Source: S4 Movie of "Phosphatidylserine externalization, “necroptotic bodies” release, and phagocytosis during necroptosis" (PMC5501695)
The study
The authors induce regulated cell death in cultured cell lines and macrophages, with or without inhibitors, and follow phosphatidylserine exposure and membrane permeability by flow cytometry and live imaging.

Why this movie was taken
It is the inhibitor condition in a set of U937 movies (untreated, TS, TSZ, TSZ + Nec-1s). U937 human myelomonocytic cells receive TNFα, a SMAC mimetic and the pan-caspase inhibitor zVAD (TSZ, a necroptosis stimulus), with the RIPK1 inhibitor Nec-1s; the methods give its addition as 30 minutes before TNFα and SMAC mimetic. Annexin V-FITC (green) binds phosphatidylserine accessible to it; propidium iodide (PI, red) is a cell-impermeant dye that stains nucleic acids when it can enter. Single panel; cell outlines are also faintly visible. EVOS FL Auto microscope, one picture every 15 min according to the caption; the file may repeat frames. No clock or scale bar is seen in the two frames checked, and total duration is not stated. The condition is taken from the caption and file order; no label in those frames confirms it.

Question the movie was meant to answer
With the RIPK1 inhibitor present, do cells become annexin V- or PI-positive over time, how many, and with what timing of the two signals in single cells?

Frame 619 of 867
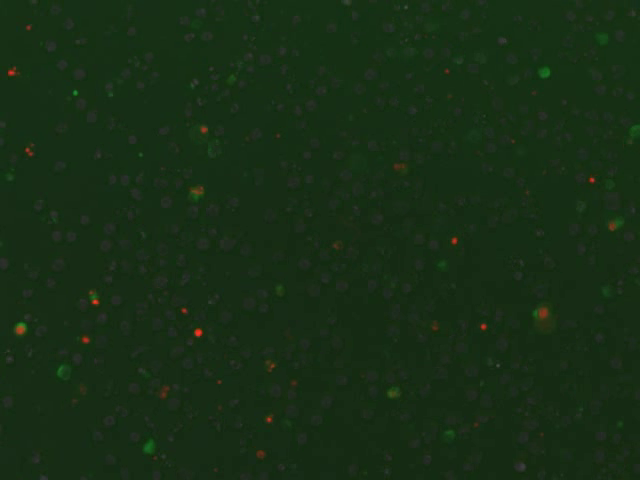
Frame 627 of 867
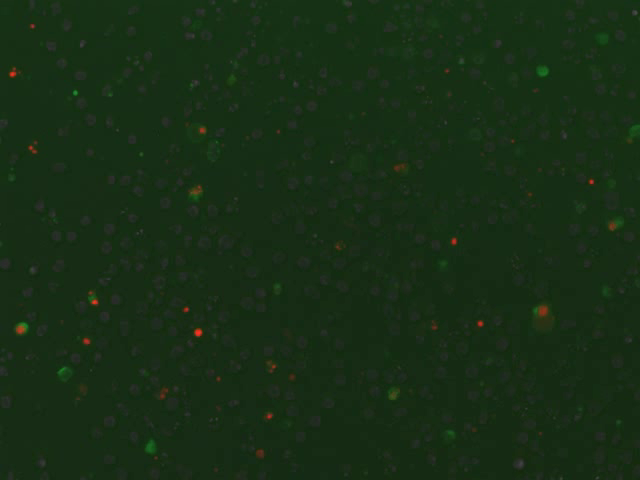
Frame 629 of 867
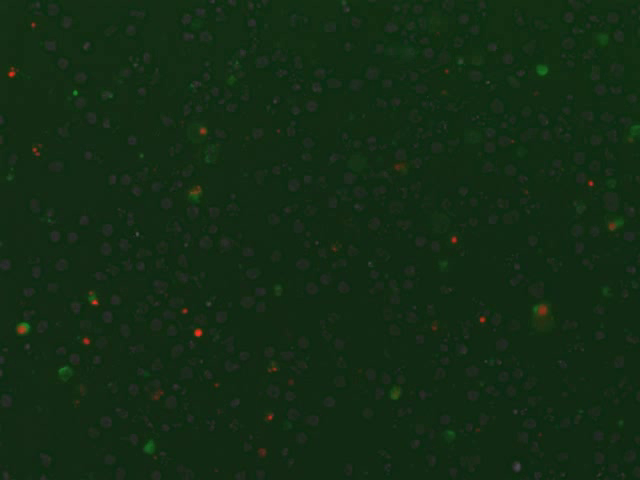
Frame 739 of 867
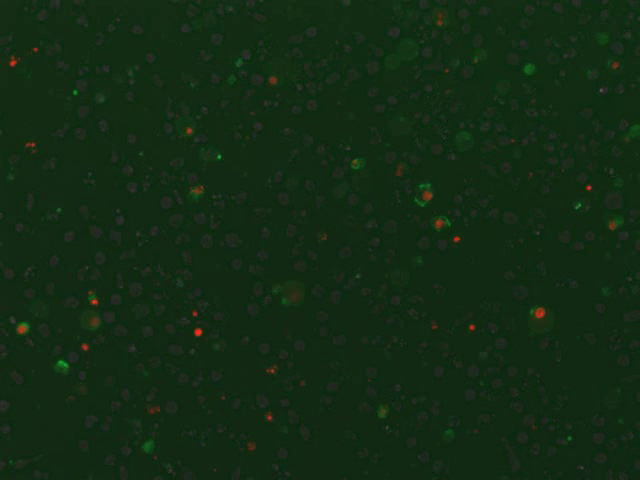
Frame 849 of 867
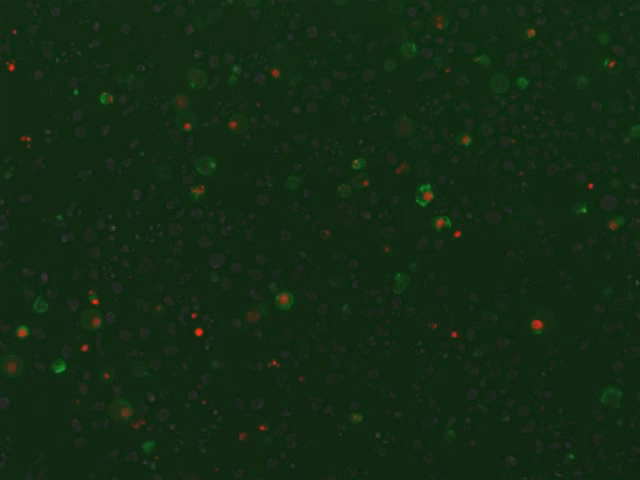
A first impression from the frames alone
Two ballooned neighbours collapse into patchy annexin V rims in the same interval. Seen: at 669 these are broad, faint annexin V discs. At 693 both contain weak diffuse PI. By 718 both have a compact PI core and a sharp, patchy annexin V crescent or rim much narrower than the earlier disc, and this form hardly changes to 867. The compact PI body beside them looks about equally sharp before and after, which argues against a whole-field focus change. Inference: the balloon ruptures or deflates after dye entry and the phosphatidylserine-bearing membrane crumples around the nucleus, concentrating annexin V. The patches may be folds or retained blebs. Collapse would then be a step distinct from exposure and from PI entry.

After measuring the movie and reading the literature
Two swollen dying cells crumple after dye enters
Two touching swollen dying cells, already taking up a dye that enters leaky cells, change within a few pictures of each other from smooth balloons into bright crumpled membranes beside the stained nucleus, whereas some other swollen cells in the same movie stay round.

No z-stack, cytosolic marker or LDH measurement exists for this movie, so deflation is inferred from shape in one plane, and rupture is untested.

What is seen is clear. Two touching U937 cells swell into smooth discs that bind annexin V weakly, and both already hold faint PI. The lower cell collapses at frames 697-709 into a body with a bright crescent. Its annexin V total hardly changes (4806 at 693, 5052 at 711) while its area falls to 0.46 and its bright level rises 3.6-fold. The upper cell is round at 701 and crumpled by 709, two to three pictures later. Its annexin V total keeps rising and its thresholded area does not fall (0.90), so new binding contributes there and narrowing is judged by eye. A PI-only neighbour and field sharpness stay steady through the event, which argues against a field-wide focus change but not fully against settling of each cell.

The best explanation is loss of tension and folding of an already labelled membrane, at about 75%. The first reader's order, dye entry then collapse, holds in 2 of 2 index cells. It is not a general rule. Of 11 new-PI discs in this movie, the automatic test finds shrinking with concentration in 3; 2 clearly stay round for twenty or more pictures (601 and 727), and 2 more to the movie's end. One cell shrinks without concentrating (687), and the cell at 657 brightens with a rising total. A single other disc collapses at 807-819 while nearly PI-negative; it may have no nucleus.

The change also occurs in TS, with a striking crescent between frames 561 and 601, and in milder form in TSZ. Scored counts are 5 of 33 in TS, 5 of 34 in TSZ and 0 of 7 untreated. These do not establish absence without stimulus, nor a TS-TSZ difference. The behaviour is not special to the RIPK1 inhibitor.

The passages I read describe no such shape change. The paper reports two-step dye entry, protein loss with dye uptake, and a lower annexin V signal in triple-positive cells, the last not what these two cells show. Its micrographs in S3 include holed and crumpled cells. The nearest paper opened, PMC9754625, separates ballooning from rupture in macrophages. What remains new is small: an annexin V view of the collapse, loosely coupled to PI in a few cells. The caption's 15-minute interval conflicts with Fig 1F, so times are in pictures.

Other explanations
1. Settling into focus at constant size: 12%. For: widefield, PI sharpens too, no z-stack. Against: limb before collapse, asymmetric crescents, stable neighbour. Needs a z-stack; not excluded.
2. New annexin V reaching inner-leaflet PS, no deflation: 8% alone. For: totals rise in the upper cell and the 657 cell. Against: total constant in the lower cell while its area halves. Likely contributes.
3. One collapse triggers the touching neighbour: about 10%, compatible with the main explanation. n=1 pair, similar PI timing; chance is enough and was not tested statistically.
4. Compression/display artefact: 2%. Seen also in TS.
5. Patches are retained blebs rather than folds: unresolved at this pixel size.

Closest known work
Nearest opened: PMC9754625. Glycine or NINJ1 loss keeps dying macrophages ballooned, so ballooning and rupture are separable. Differs: mainly pyroptosis, no annexin V redistribution; TNF+BV6-type killing not protected.
PMC12779560 (opened, only the abstract passage returned): SIGLEC12 needed for rupture in necroptosis; deficient cells stay ballooned.
PMC10657445 (opened): swelling activates NINJ1.
PMC5752838 (opened): review of necroptotic swelling and rupture versus flat pyroptotic cells.
PMC6551822 (opened, nothing relevant returned).
PMC10307626, PMC6819419: search results only.
Left as new: a pictured annexin V balloon-to-crescent change in U937 under Nec-1s, and its loose link to PI in a handful of cells.

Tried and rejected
Field-wide focus or exposure change: rejected. Exactly simultaneous collapse: rejected, 2-3 pictures apart. 'Collapse follows dye entry' as a general rule: not supported (n=1 counterexample). 'Absent in untreated': 0 of 7 is too small beside 3 of 11, 5 of 33 and 5 of 34. My earlier remark that crescents are commoner in TS and Nec-1s than TSZ: withdrawn; 5 of 33 and 5 of 34 show no TS-TSZ difference. Thresholded area alone: unreliable for faint discs and spread folds; automatic sets include neighbours and debris. First cross-movie run printed nothing; rerun. Caption clock: not used.

